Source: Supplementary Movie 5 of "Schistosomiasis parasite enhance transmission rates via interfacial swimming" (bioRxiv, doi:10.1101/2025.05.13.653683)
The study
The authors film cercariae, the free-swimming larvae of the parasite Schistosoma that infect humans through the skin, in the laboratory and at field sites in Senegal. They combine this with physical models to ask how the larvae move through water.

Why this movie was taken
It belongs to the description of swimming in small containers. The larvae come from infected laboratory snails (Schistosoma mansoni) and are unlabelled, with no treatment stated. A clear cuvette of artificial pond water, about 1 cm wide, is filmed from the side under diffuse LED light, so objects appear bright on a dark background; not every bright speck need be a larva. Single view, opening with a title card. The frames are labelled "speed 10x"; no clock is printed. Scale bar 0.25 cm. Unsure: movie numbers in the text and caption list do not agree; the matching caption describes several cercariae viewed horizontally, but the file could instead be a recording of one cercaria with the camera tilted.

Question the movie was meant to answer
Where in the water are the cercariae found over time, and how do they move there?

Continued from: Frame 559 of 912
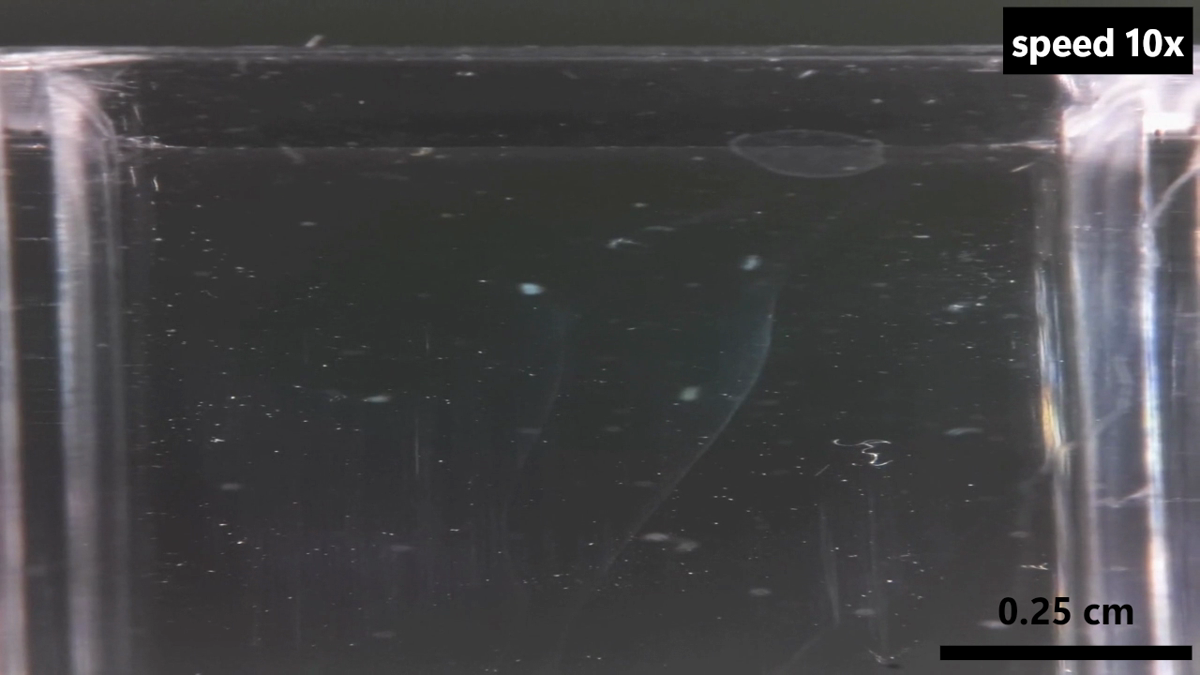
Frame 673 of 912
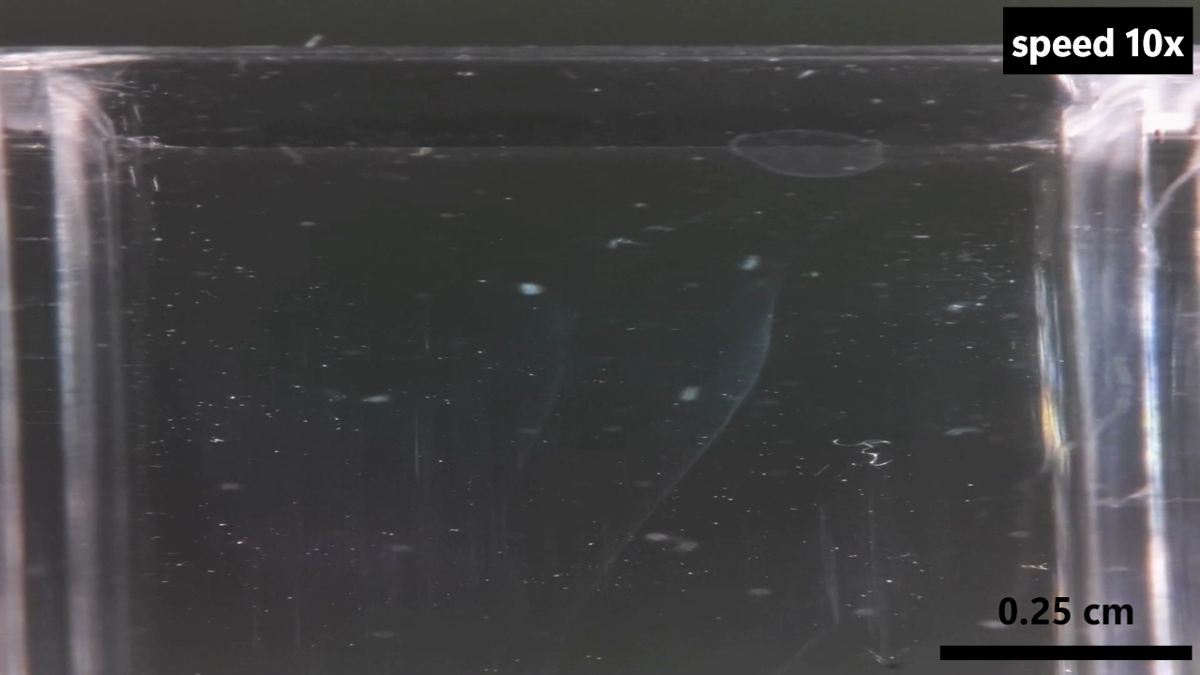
The cercaria continues to circle at the surface and then travels back across the cuvette to the wall with the upright bodies. In this 38-second stretch (at 30 frames per second) it first makes about two circuits 3 to 4.5 mm wide. It then stops for two seconds, runs about 4.5 mm, rests for nearly five seconds, makes a short loop and reaches the wall.

The first stop explains the paired streaks. The pair opens into a V, joined at the tail end and about 0.2 mm apart at the head end. One larva whose tail stays at the interface while its head sinks about 0.1 mm would give this, with the upper arm as its reflection. A reflection in the underside implies that the surface is seen from slightly below, so the circles, clockwise in this view, would be anticlockwise from above.

During both rests the larva stays at the surface and restarts there, without a climb. That is consistent with an interface that lets it rest without losing height, though the supporting force is not measured. The run back goes against the flow of specks under the surface, so it is not passive transport.

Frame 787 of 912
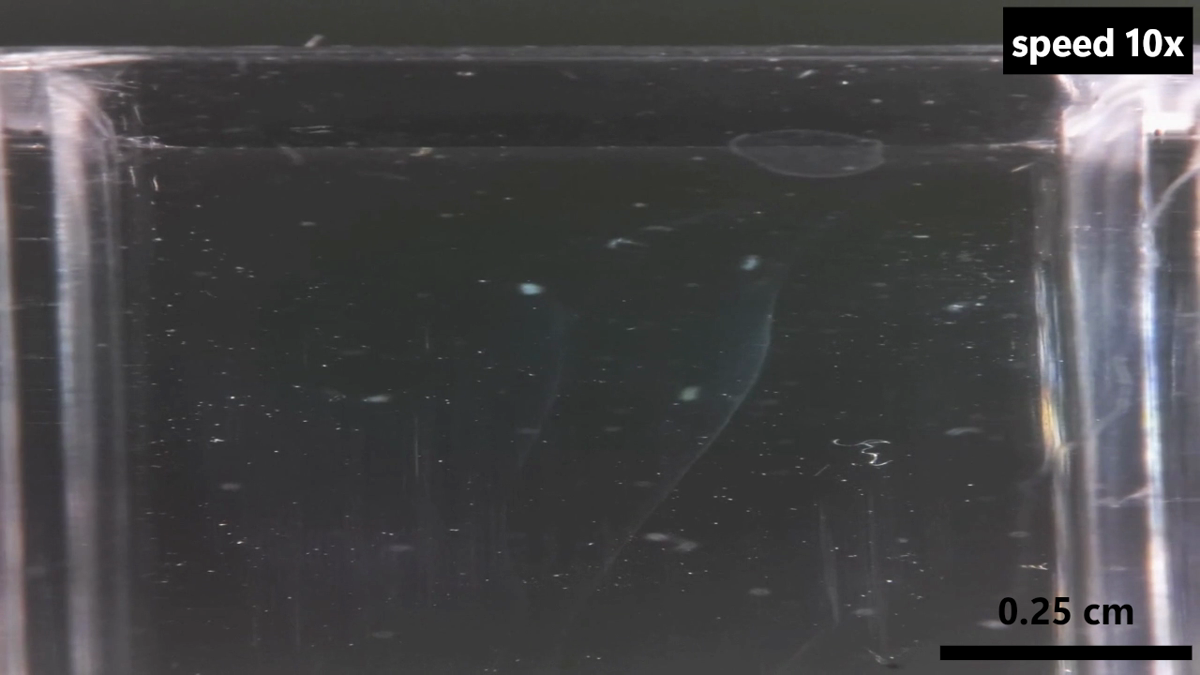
The cercaria is held at the wall with the upright bodies for about 17 seconds (at 30 frames per second), then returns to circling. At the wall it is foreshortened and shifts slightly within the surface band, as on its earlier long stay. It then leaves along the surface and makes about two and a half tight circuits, roughly 3 mm wide and 7 to 9 seconds each, at about 1.2 mm per second. The turning sense is the same as before.

Escape without any change in gait sense suggests that the wall delays the larva rather than resetting its behaviour. The tight loops carry it back toward the wall again and again, but it now turns just short of it.

A speck drifting along the surface crosses mid-width during these loops at about 0.06 mm per second on a smooth path. That gives the motion of passive debris here, some twenty times slower than the larva and without turns. Below, fine specks keep circulating, and no body of larval size leaves the surface.

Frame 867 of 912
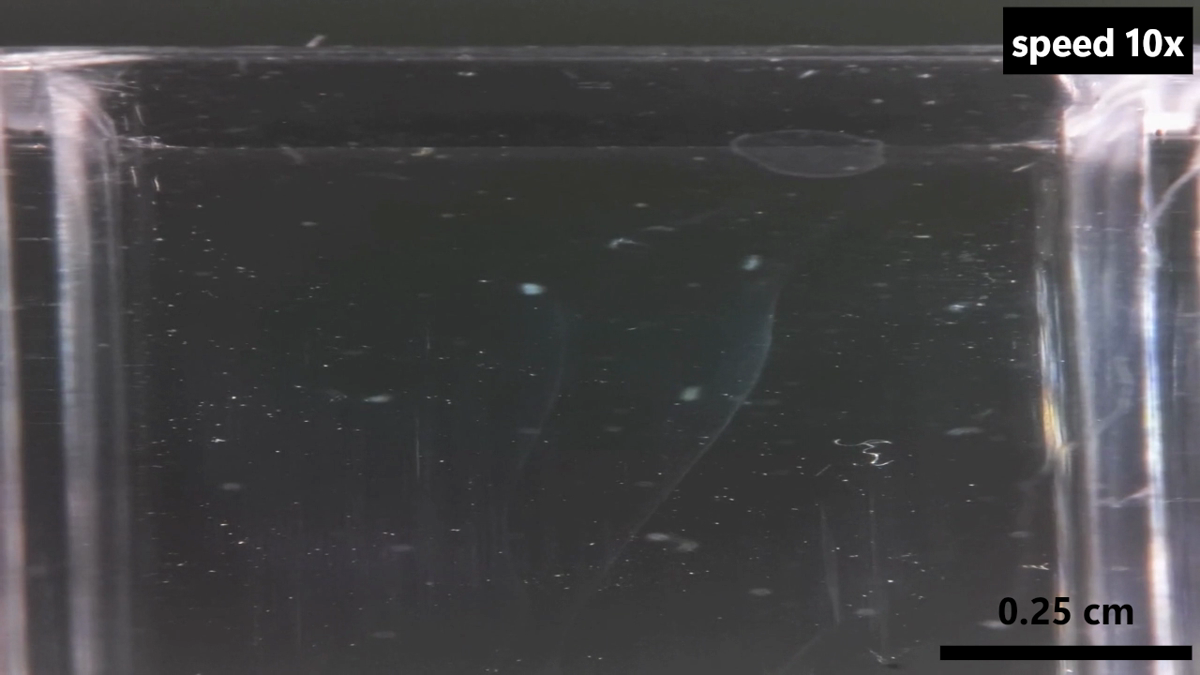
The cercaria goes on circling along the interface and slowly shifts away from the wall with the upright bodies. In about 27 seconds (at 30 frames per second) it makes about two and a half circuits, each 3.5 to 4.5 mm wide, at about 1.2 mm per second. Both ends of each loop lie farther from that wall than those of the loop before. One circuit takes nearly 12 seconds and the one before it about nine, so the larva probably slows or pauses during it.

The loop centre moves in the same direction as the specks flowing under the surface, but more slowly than the specks themselves. Flow probably shifts the circles, while the larva's own thrust makes them.

The larva shows no descent into the water below, where only fine specks move and the larger bodies stay stuck. Staying at the surface would spare it repeated climbs against its own weight, but energy use is not measured here.

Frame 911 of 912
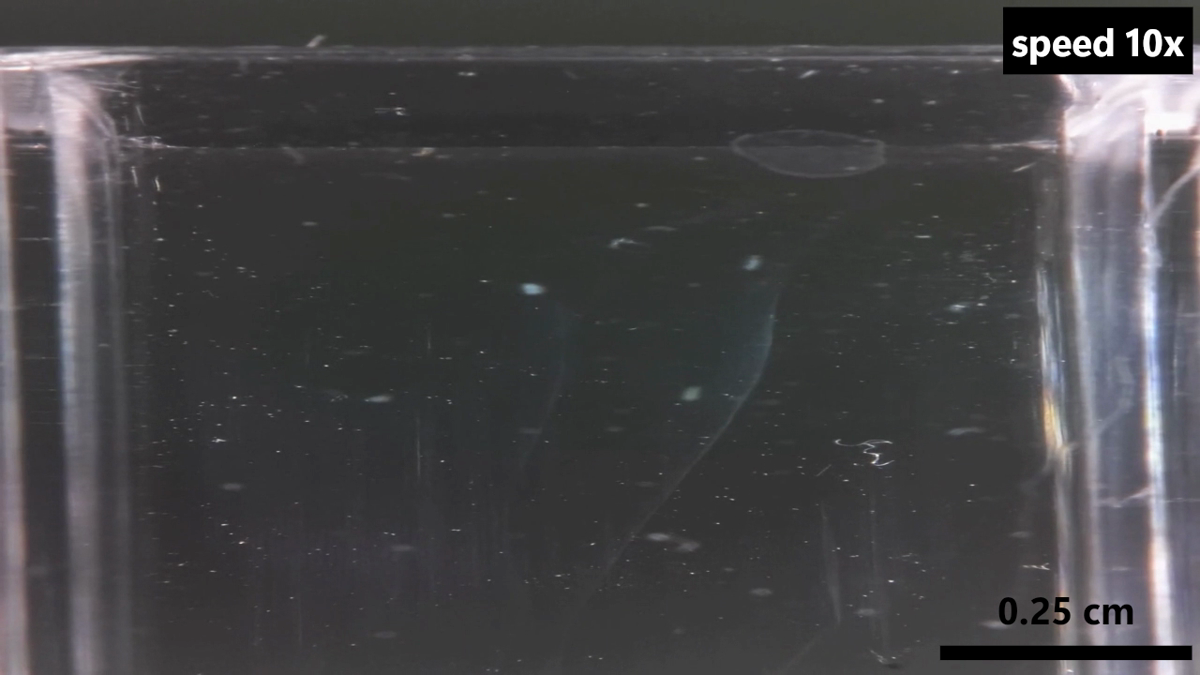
The cercaria is still circling at the air-water interface when the movie ends. In the last 15 seconds (at 30 frames per second) it completes about one and a half circuits just under 4 mm wide, at about 1.2 mm per second. It turns at mid-width, returns toward the wall with the upright bodies, swings outward and is on its return leg in the final frame. The streaks that seem to come and go at different places are therefore one body on a continuous path.

Over the movie this larva has circled in one sense, stopped briefly with its head dipping, and spent two long spells at a wall, all within the surface band. No descent is seen. Specks in the water circulate, and specks on the surface drift slowly, but neither reverses like the larva, so this is swimming.

The tail probably provides thrust from a nearly horizontal body with its tip at the interface, which would also explain why the larva can stop without leaving the surface. The beat itself and the force at the tail tip are too fast or too small to see here.

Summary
A Schistosoma cercaria lives on stored glycogen and, from other work, is denser than water, so it sinks at rest and beats its forked tail to climb. Here one larva swims along the air-water interface from the first seconds to the last. Times are real time after the cuvette appears (frame 73), assuming 30 frames per second.

It circles in one sense, in loops mostly 3 to 5 mm wide lasting 7 to 12 s, at about 1.2 mm per second. Its centre wanders: near the opposite wall at first, then at the wall with the two upright marks from about 54 to 84 s (to frame 325). Loops then advance across the cuvette between about 96 and 130 s (frames 361–463). It returns to the first wall from about 200 to 217 s (frames 673–723) and circles away from it until the end at 279 s.

Between runs it stops for about 2 to 5 s at the surface. In some stops the head dips while the tail stays at the interface (frames 165–171, 551–557, 623–629).

Fine specks in the water circulate at about 0.1 to 0.3 mm per second. The larger bodies stay fixed in that flow, so they are very probably marks or stuck debris.

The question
The movie answers for one larva. The cercaria is found at the surface throughout, and no body of larval size is seen moving through the water below. It moves in horizontal circles by active swimming: it runs with and against the flow at similar speed, while debris on the surface drifts about twenty times more slowly without turning. The brighter, wider head end trails, so it swims tail-first, a circling mode also described in S. mansoni and S. rodhaini cercariae in a dish (PMC2632657). The surface is probably seen from slightly below, which makes the circles anticlockwise from above.

The movie does not show the arrival at the surface, the tail beat or the force that holds the larva there. One larva cannot give the distribution of a population. It therefore fits a recording of a single cercaria with the camera tilted better than one of several larvae.

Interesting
First, the turning sense never changes, even after stops and long stays at a wall. The body or tail stroke may be asymmetric when one end is tied to the surface. Confidence is moderate for the constant sense and low for the cause. High-speed views from above, comparing many larvae at and below the surface, would test this.

Second, the head dips during stops while the tail stays up. The tail tip may be held by surface tension, letting the larva rest without paying for a climb. Confidence is moderate for the posture and low for the force. Comparing stops with and without lowered surface tension, and with killed larvae, would separate holding from slow sinking.

Third, two long stays occur at the same wall, although the flow under the surface runs away from it. One-sided circling may press the larva against a wall, or the curved water edge may trap it. Confidence is low. Wider dishes and walls with a flat water edge would separate these.

